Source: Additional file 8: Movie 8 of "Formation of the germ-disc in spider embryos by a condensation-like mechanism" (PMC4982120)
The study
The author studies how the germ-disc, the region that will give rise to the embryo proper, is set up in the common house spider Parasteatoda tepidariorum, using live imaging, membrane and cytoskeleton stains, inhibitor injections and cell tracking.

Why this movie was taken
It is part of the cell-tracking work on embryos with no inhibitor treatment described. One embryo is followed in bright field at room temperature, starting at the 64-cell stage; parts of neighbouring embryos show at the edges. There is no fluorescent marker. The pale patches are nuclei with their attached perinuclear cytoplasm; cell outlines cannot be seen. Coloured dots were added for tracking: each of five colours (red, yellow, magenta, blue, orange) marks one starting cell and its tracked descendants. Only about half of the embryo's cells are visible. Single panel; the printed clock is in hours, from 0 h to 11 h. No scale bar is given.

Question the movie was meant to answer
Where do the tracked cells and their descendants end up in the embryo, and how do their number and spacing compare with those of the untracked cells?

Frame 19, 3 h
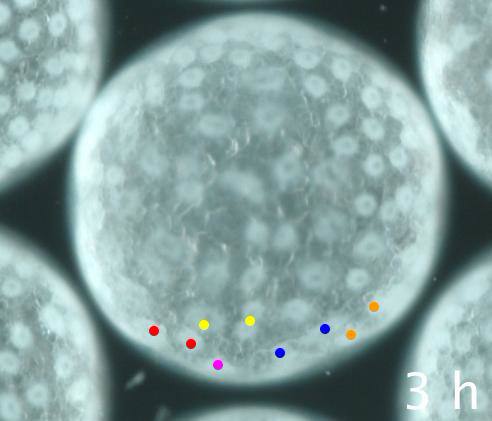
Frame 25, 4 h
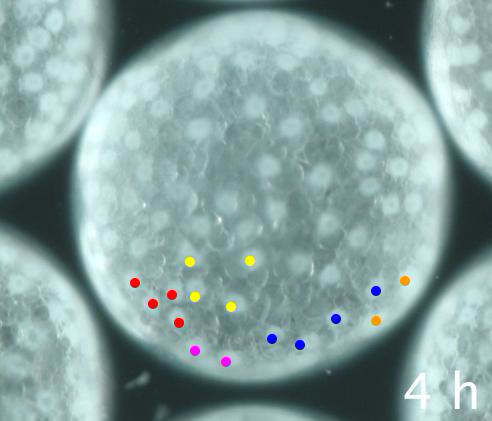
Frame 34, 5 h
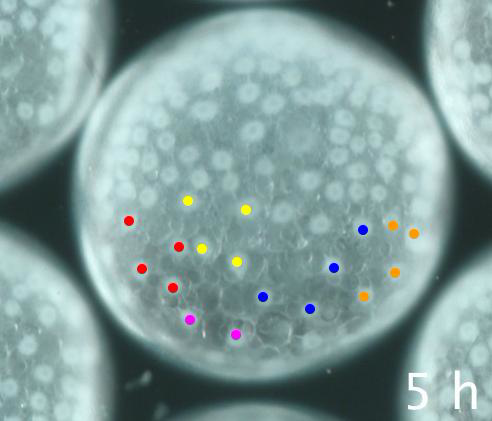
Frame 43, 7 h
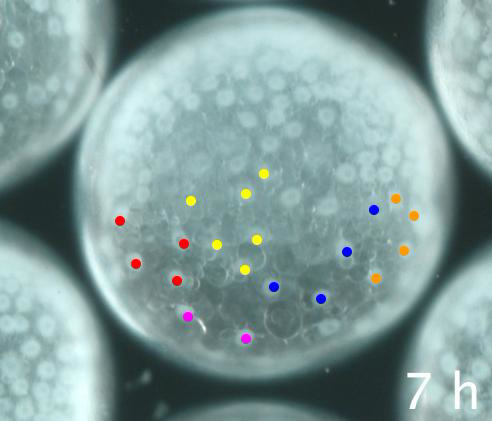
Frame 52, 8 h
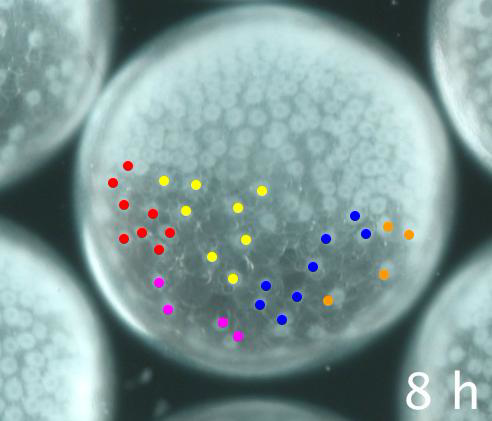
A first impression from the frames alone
Division timing runs in sub-branches of a clone, not just in whole lineages. The notes rank colours, but the order repeats one level down. In the second tracked round the inner yellow nucleus (the one nearer blue) splits before its sister (about frame 20 against 22). Its two daughters are then the first yellow nuclei to split again (by frame 41), while the sister's daughters split about frames 45-47. In red, the branch nearest the embryo's flank splits first (frame 22) and both its daughters split first again (by frame 49). In blue, the orange-facing branch splits first (frame 22) and both its daughters split before the other branch (by frame 49 against 51). The early branches lie in different directions within their clones, so one wave crossing the surface does not easily explain them. Inherited cytoplasm share or a cycle regulator would fit, but local position cannot be excluded. Orange agrees only partly: the vegetal branch leads in round two and one of its daughters leads in round three.

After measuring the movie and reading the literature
Early-dividing spider cells pass on their head start
In four of four clearly readable cell families from two spider embryos, the cell that divided slightly before its sister gave two daughters that both divided before their cousins; why is not known.

Two limits come first. Position and family cannot be fully separated here, and the cause of the timing is untested: a whole-embryo tree with volumes, density and finer sampling is needed and could not be made from these movies.

Early spider nuclei divide in step until about 64 cells, then lose synchrony. The question is whether that loss runs in families.

The ordering itself holds. From segmented dots checked by eye: yellow 20 -> 40, 40 against 22 -> 45, 46; red 22 -> 48, 49 against 24 -> 51, 52; blue 22 -> 45, 48 against 23 -> 50, 51. Movie 7 magenta, in another embryo, gives 22 -> 43, 43 against 23 -> 46, 49. That is 4 of 4 clear clones; orange agrees with a tie and four clones cannot test it. In blue and Movie 7 magenta the first lead is one frame, the sampling limit. Cyan splits by branch with no earlier lead.

Early mothers giving early daughters is expected if cycles are equal, which covers most of red and orange. The gap grows by 3 frames or more in yellow, blue and Movie 7 magenta, but not between two untracked families (22 and 23). Mother and daughter cycle lengths are not clearly correlated, so an inherited rate is not shown.

Position is the strongest rival: a plane fit explains 64% of timing without orange, and two clones are ordered along their length. At matched distance, though, sisters differ by about 1.1 frames, cousins 3.7, unrelated cells 5.7. Four untracked families give daughters at 38-39, 46-47, 47-48 and about 53. One yellow nucleus splits at 40 beside unrelated nuclei that wait until about 48 and 53, while its more distant sister also splits at 40. A smooth wave alone does not do that. This set is small, hand-scored and unblinded, and its permutation test is not significant alone (p 0.19; 0.05 with yellow).

Cytoplasm share is a guess: smaller patches tend to divide later, with confounds. Crowding shows the same direction without significance and stays open.

The paper counts divisions and shows stills, without a timing tree. In medaka the earliest cell's daughters also divide first, and inherited size inequality is suspected in zebrafish. What is left as new is a spider case in two embryos with an equal-distance comparison in one: modest interest.

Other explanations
1. Smooth wave or local position. For: a plane fit explains 64% of tracked timing without orange; blue and Movie 7 magenta are monotone along their chains; clones are spatially coherent. Against: at frame 34 one yellow nucleus (splits 40) lies about 32 and 40 px from unrelated nuclei that split at about 53 and 48, while its sister about 54 px away also splits at 40 (coordinates; images). Smooth position alone: about 15%; contribution likely.
2. Plain carry-over of phase with equal cycles. For: explains most of red and orange, and the untracked 22/23 families; mother-daughter cycle correlation is not significant. Against: yellow, blue and Movie 7 magenta widen by 3-3.5 frames; untracked cycles run from 19-20 to 29 frames. Alone: about 20%. It is itself a form of family timing, so it overlaps with the best explanation.
3. Local crowding. For: four-neighbour distance runs the expected way (rho -0.36, p 0.17, 16 nuclei; -0.66, p 0.16, 6 families). Not excluded and underpowered. As main carrier: about 25%.
4. Tracking error. Movement is large around frames 22-27, dots hide nuclei and the linker failed in red. Against: no repeated frames and dot-free nuclei agree. About 5%.
5. Regional fate: may explain orange as a slow whole clone; it was not tested within clones.

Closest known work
Nearest: PMC3131289 (passages read): medaka; daughters of the earliest cell enter division before the others (Fig. S3). Nearly the same observation, linked to central position. Left as new: the spider, two embryos, several clones and an equal-distance comparison.
PMC10978805 (passages read): review; size inequalities drive zebrafish desynchronisation, with indications that they pass to daughters. Same principle; not spiders.
PMC9259616 (passages read): cricket; cycle length co-varies with local density rather than lineage. My density trend has the same sign and is not significant, so I cannot claim a contrast.
PMC4309120 (passages read): C. elegans; cycle length scales with cell volume, measured there, not here.
PMC7018508 (abstract only): cycle correlations up to second cousins in cultured cells.
PMC9535882 and PMC7082966 (passages read): Parasteatoda; no division-timing inheritance in the passages read.

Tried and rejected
Results against or inconclusive: plane fit on position explains 64% without orange and 75% with it; matching permutation p 0.19 untracked, 0.05 with yellow; mother-daughter cycle correlation p 0.19; density trend same sign as crowding, not significant; patch size only suggestive; untracked 22/23 families do not widen; cyan splits by branch without a prior lead; orange tied; three sister pairs differ by 3 frames (blue, orange, Movie 7 magenta), as much as red's cousins. Including orange, unrelated pairs show no steady rise with distance (8.8, 10.4, 6.7 frames), because orange is slow as a whole. Birth/cycle correlation is partly regional. Untracked families were chosen for being traceable and scored unblinded. The linker misassigned red at 49.

